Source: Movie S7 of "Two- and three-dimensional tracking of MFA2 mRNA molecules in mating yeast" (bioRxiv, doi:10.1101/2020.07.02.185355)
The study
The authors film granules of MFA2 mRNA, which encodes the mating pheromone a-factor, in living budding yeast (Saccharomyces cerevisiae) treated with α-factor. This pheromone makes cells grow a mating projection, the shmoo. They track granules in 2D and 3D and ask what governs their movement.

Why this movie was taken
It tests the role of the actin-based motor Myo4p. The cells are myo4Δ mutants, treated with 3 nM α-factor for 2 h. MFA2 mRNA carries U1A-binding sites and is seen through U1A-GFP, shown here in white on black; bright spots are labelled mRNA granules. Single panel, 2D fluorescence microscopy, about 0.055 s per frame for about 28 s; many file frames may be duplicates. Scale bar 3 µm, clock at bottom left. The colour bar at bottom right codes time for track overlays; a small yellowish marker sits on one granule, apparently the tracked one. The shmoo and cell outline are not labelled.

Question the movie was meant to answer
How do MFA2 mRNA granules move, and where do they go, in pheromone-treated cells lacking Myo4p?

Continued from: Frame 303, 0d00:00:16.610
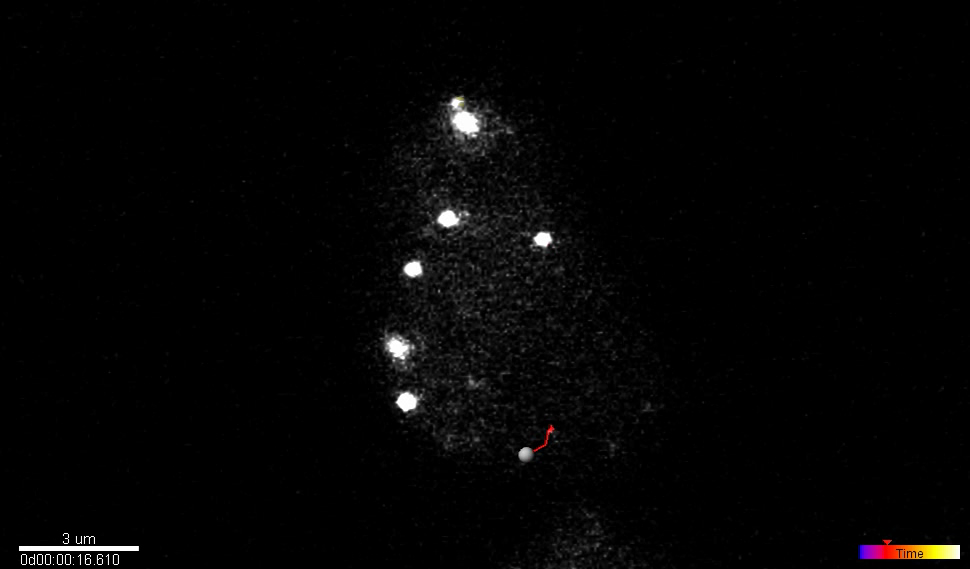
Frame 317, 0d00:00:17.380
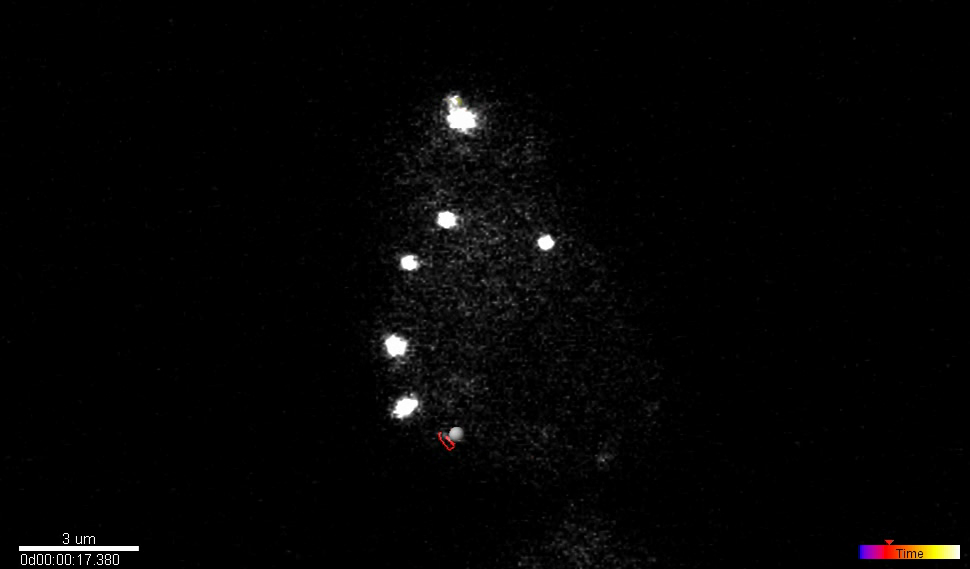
Without Myo4p, the small MFA2 granule lingers on the tipward side of the brightest one instead of diffusing past and away. It partly blends with its neighbour near 16.9 s, then is resolved again, ending about 0.5 µm away, close to where it began. My passing explanation still holds, but the lingering makes confinement in the narrow tip, or a loose contact between the two, more plausible; 0.8 s is too short to choose.

The midway granule nearest the tip hardly moves, while its neighbour at the cell edge creeps about 0.2 µm, mostly tipward, and the granule across the cell shifts less than 0.1 µm. These small, opposing displacements fit local jiggling, not whole-cell drift. The satellite tightens into a core as the large cluster elongates and moves slightly rearward, probably through rotation, depth changes or rearrangement of a loose assembly.

The rear track leaps about 2 µm within roughly 0.1 s, faster than a motor run. Two dim specks remain near the rear edge, one of them where the track had been. The marker probably followed a small, dim granule and has now been linked to something else, so the leap is mistracking, not transport.

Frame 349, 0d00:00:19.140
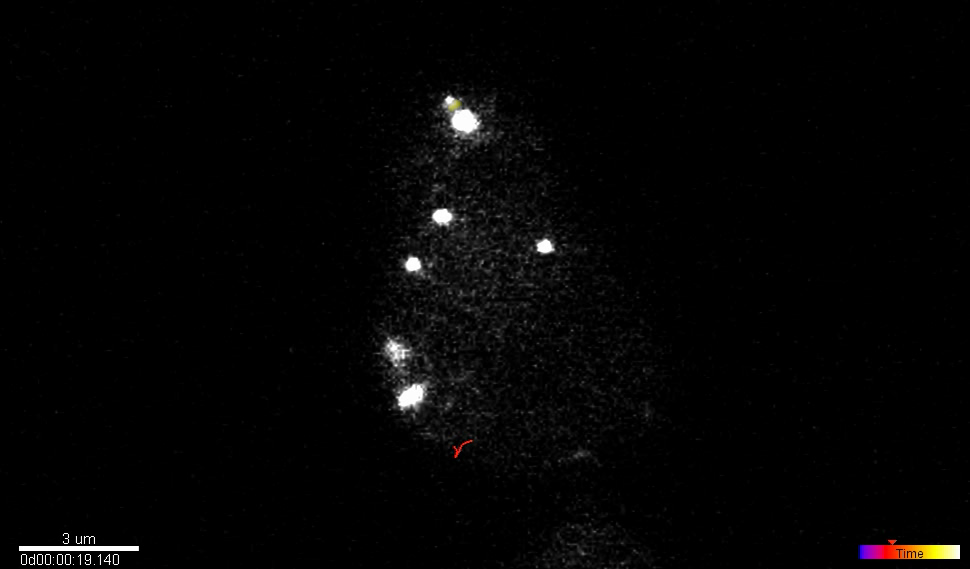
Without Myo4p, the small MFA2 granule stays beside the brightest one at the end of the probable shmoo. This lasts long enough to favour local retention over a chance lingering. The two repeatedly blend and separate, forming a single body with a shoulder by about 18.9 s, then resolving again about 0.6 µm apart. The small granule has now spent some 2.5 s here, whereas it previously swung over greater distances in 1 to 2 s. The narrow tip, a loose tether or intermittent contact could each hold it; the recurring small gap argues against complete fusion.

The large cluster moves tipward by about 0.3 µm in total, but slips back partway, so jiggling explains it better than a motor run. The satellite makes a brief rearward step and returns, then becomes mottled and dim within the last 0.3 s, while the adjacent cluster stays bright; it probably left focus by itself. The remaining granules shift only about 0.1 to 0.15 µm in differing directions, as constrained particles would.

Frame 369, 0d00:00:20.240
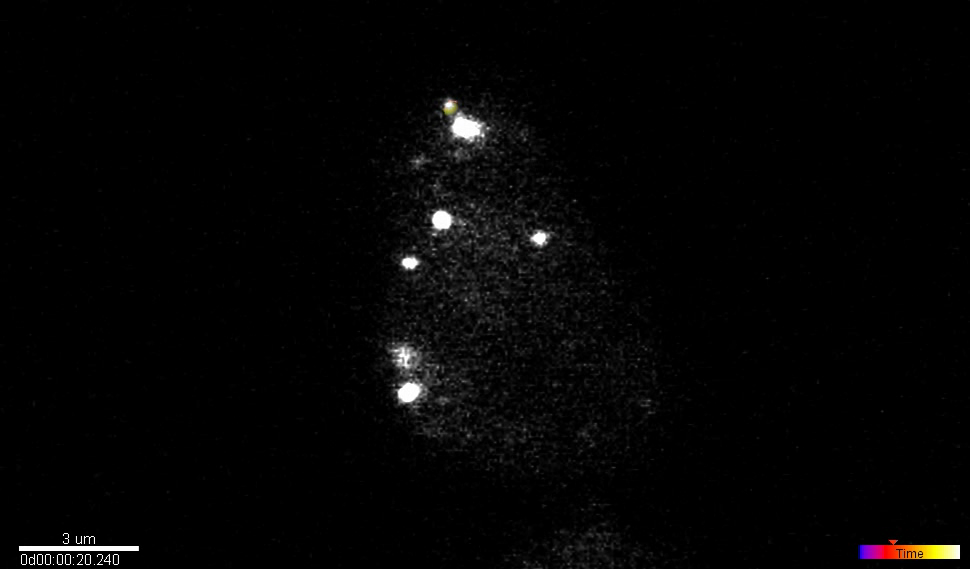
Without Myo4p, the small MFA2 granule remains at the end of the probable shmoo, now resolved beside the brightest one throughout, about 0.65 to 0.7 µm away. That further weakens fusion. Both shift rearward by about 0.15 µm, mostly late in the interval, so a loose link or shared local movement regains some weight after I had discounted it, although shifts this small could coincide by chance.

The granule across the cell creeps about 0.2 µm tipward and inward, opposite to the tip pair, while the midway granules move only about 0.1 µm; whole-cell drift cannot explain this, and local diffusion can. The large cluster rounds up from an elongated form and moves about 0.15 µm further tipward. Its dim, mottled satellite fades, briefly regains a core, then spreads as it moves inward. Both movements narrow their gap, from about 1.2 to 0.9 µm. A faint patch near the cell edge behind the tip persists for much of the interval and may be a small, out-of-focus granule. The rear track is gone.

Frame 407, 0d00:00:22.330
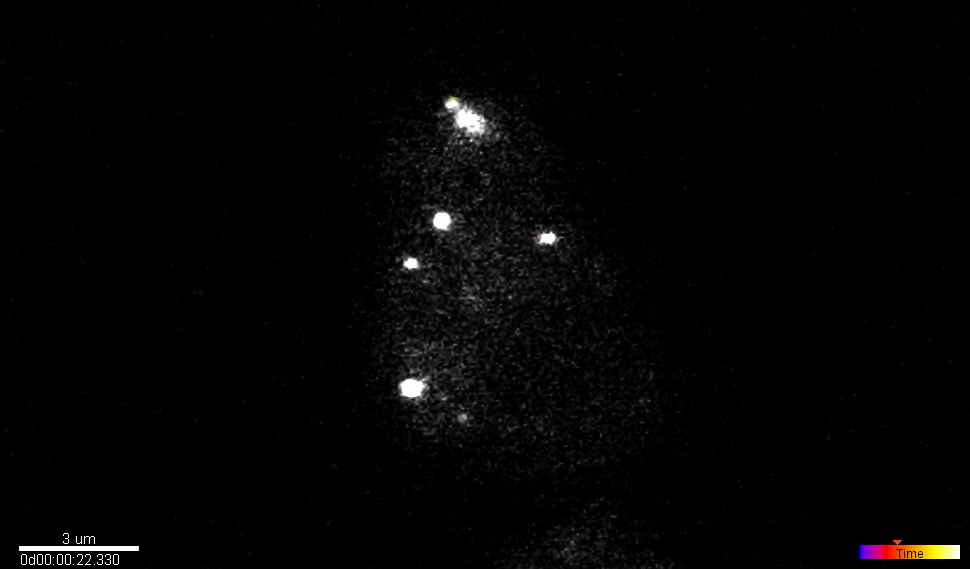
Without Myo4p, the small MFA2 granule swings around the tipward side of the brightest one instead of leaving it, which favours a loose tether or intermittent contact over two particles that merely share the narrow shmoo tip. It partly blends with its neighbour near 21 s, lies almost straight tipward of it at about 21.3 to 21.7 s, then swings back to its original side. Their gap stays between roughly 0.45 and 0.7 µm, although the nearby cell edge could also restrict it this way. The pair has now stayed together for over 5 s.

The granule across the cell moves about 0.2 µm outward, undoing most of its inward creep, as a confined random walk would. The midway granules hardly move.

The satellite spreads into haze and fades almost in place while the adjacent large cluster stays compact and bright, so it probably left focus alone. A faint speck appears intermittently rearward of the cluster, perhaps a small granule passing through the focal plane; nothing links it to the satellite.

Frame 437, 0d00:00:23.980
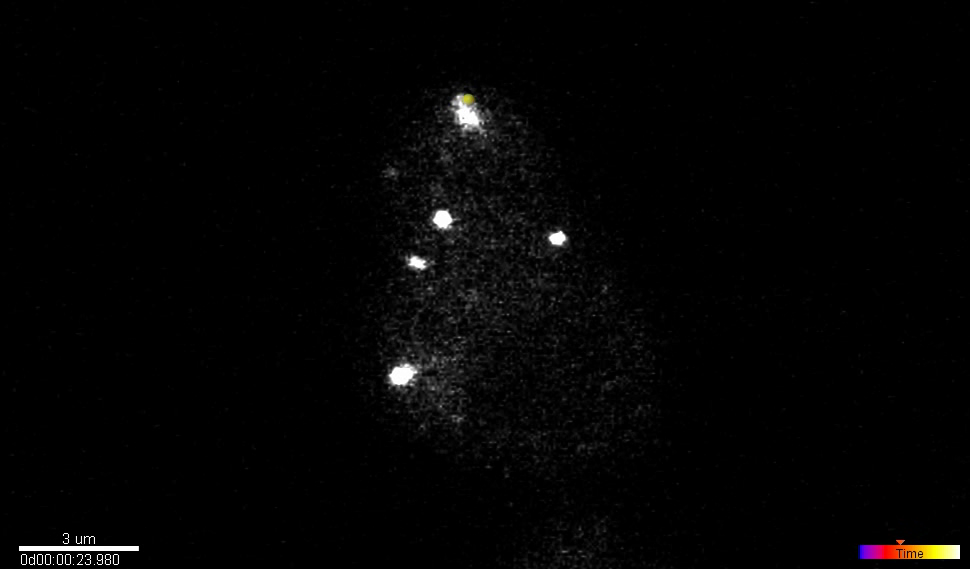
Without Myo4p, the small MFA2 granule keeps circling the tipward side of the brightest one, now for over 7 s, which still favours a loose tether or intermittent contact, with confinement by the nearby cell edge as the alternative. It blends into a shoulder, emerges dimmer and almost straight tipward near 23.4 s, then stays about 0.4 µm away beneath its marker. The brightest granule ends elongated and mottled, so overlap makes the final separation uncertain.

The large cluster creeps about 0.4 µm tipward and toward the cell edge. It has been moving this way, with small setbacks, since about 17.6 s, gaining roughly 0.75 µm at near 0.1 µm/s. A pure random walk with its step size would rarely go so far in one direction, so a weak bias is plausible, perhaps from slow flow, crowding or attachment to a moving organelle; a motor is not required. The granule across the cell moves almost 0.3 µm outward, mainly early, then holds. It has overshot its earlier position, so it is less tightly confined than I suggested. The midway granule nearest the tip barely moves, arguing against whole-cell drift. The satellite is not resolved, but a broad haze inward of the cluster is where it would lie if out of focus.

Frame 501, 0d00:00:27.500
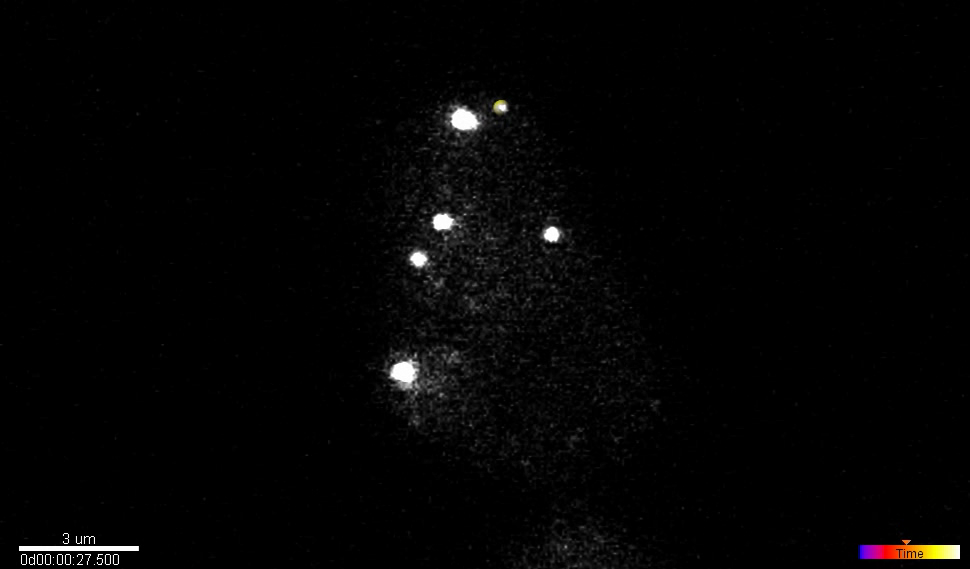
Without Myo4p, the small MFA2 granule probably works free of the brightest one but stays in the shmoo tip. It blends into its neighbour by about 24.6 s and is unresolved near 25.1 s. By 25.7 s a small granule emerges on the flank facing the granule across the cell, still bridged to its neighbour. It then separates fully, widening the gap from about 0.8 to 1.0 µm. It is probably the same particle, though the break in tracking leaves this unproven. The gap exceeds its recent 0.4 to 0.7 µm range, so I gave a short tether too much weight; confinement by the narrow tip, with perhaps transient contact, now fits better.

The granule across the cell drifts about 0.15 µm inward, while the midway pair shifts only about 0.1 µm. The large cluster's tipward creep slows to about 0.1 µm in 3.5 s, but is not undone. Over these 27 s, no granule shows a sustained motor-like run and none crosses from the broad body into the shmoo. Myo4p is therefore not needed for granules to move locally or remain near the tip, but how the tip granules first arrived was not seen.

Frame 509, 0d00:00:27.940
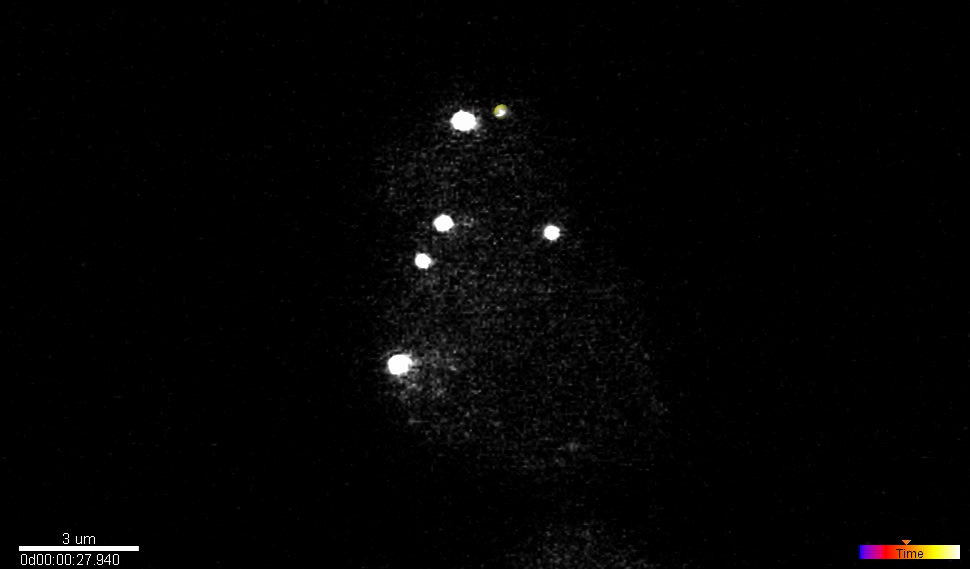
Without Myo4p, the small MFA2 granule is still in the shmoo tip at the end of the movie, jiggling rather than leaving or running. Its gap from the brightest granule closes from about 1.0 to 0.75 µm by 27.7 s and then reopens to about 1.0 µm. Both granules shift by roughly 0.1 µm, toward each other and then apart. This quick reversal fits confined diffusion, and the two stay resolved.

The large cluster moves about 0.2 µm tipward and toward the cell edge, while the midway granule by that edge shifts about 0.1 µm inward and slightly rearward, and the granule across the cell barely moves. Whole-cell drift therefore cannot explain the cluster's motion. The step resumes its slow creep, which has now carried it about 1 µm in 10 s, the longest one-way movement of any granule here, yet it remains far from the shmoo. The satellite stays unresolved, but the dim haze inward of the cluster persists, so it has probably remained out of focus and has not merged with the cluster.

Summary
This pheromone-arrested MATa cell packages MFA2 mRNA, the a-factor message, into several granules and keeps them mobile without Myo4p. At the start, the brightest granule and a small tracked one already lie in the narrow end, probably the shmoo. The small granule advances about 1.4 µm along the tapering side of the tip in 4.6 s, disappears, and probably returns at about 6.5 s. It then swings over the same small area until 14.3 s, moves about 0.8 µm tipward within 1 s, and stops. It meets the brightest granule near 15.9 s and probably lingers beside it until about 24–25 s. A small granule, probably the same one, then separates and ends about 1 µm away. The brightest granule shows almost no net displacement, and the three midway granules end within about 0.5 µm of where they began. The large rear cluster first blurs and condenses, and a satellite parts from it at 3.3–5 s. From 17.6 s the cluster creeps about 1 µm tipward, at near 0.1 µm/s. Diffusion, confined in the tip and with excursions in depth, explains most of this; the cluster's creep suggests a weak bias.

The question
The movie answers this partly. Without Myo4p, MFA2 granules still move, mostly by short, reversing, independent steps. None shows a sustained motor-like run, and none passes from the broad body into the shmoo; the authors likewise report that granules in this mutant did not appear to translocate there. Granules occupy the probable shmoo from 0 to 27.9 s, so Myo4p is not essential for local movement or for presence near the tip, but their arrival was not seen. P-bodies in dividing myo4Δ cells behave similarly, diffusing freely while failing to reach the daughter (PMC4053424). One cell followed for 28 s cannot show whether Myo4p changes speed or efficiency. In the authors' untagged-motor control filmed at the same frame rate, compact granules jiggle over similar distances, so local motion alone does not reveal the defect. The single plane and tracking gaps limit identity and path. The rear track probably began on a dim granule but later jumped by mislinking, so it is not evidence of transport.

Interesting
First, the small tip granule diffuses about ten times faster than its bright neighbour, near 0.03 against a few thousandths of a µm²/s. Size-limited diffusion or tethering of the larger granule could explain this. I am confident of the contrast, not the cause; mean-squared displacement against brightness in many cells, with and without latrunculin, would test it.

Second, the small granule stays near the brightest for roughly 8 s, blending and separating without clear fusion. Reversible contact or crowding in the tip is possible. Confidence is low to moderate; two-colour 3D tracking of granules could distinguish contact from overlap.

Third, the rear cluster's slow creep is the longest one-way movement here, about three times what diffusion would typically give along that axis. It can be followed without a break, and a haze beside it persists after the satellite fades, so an identity swap is unlikely and merging is not needed. Flow, crowding or attachment to an organelle could cause it. Confidence is moderate for the bias and low for the cause; volumetric imaging with actin and organelle markers would decide.

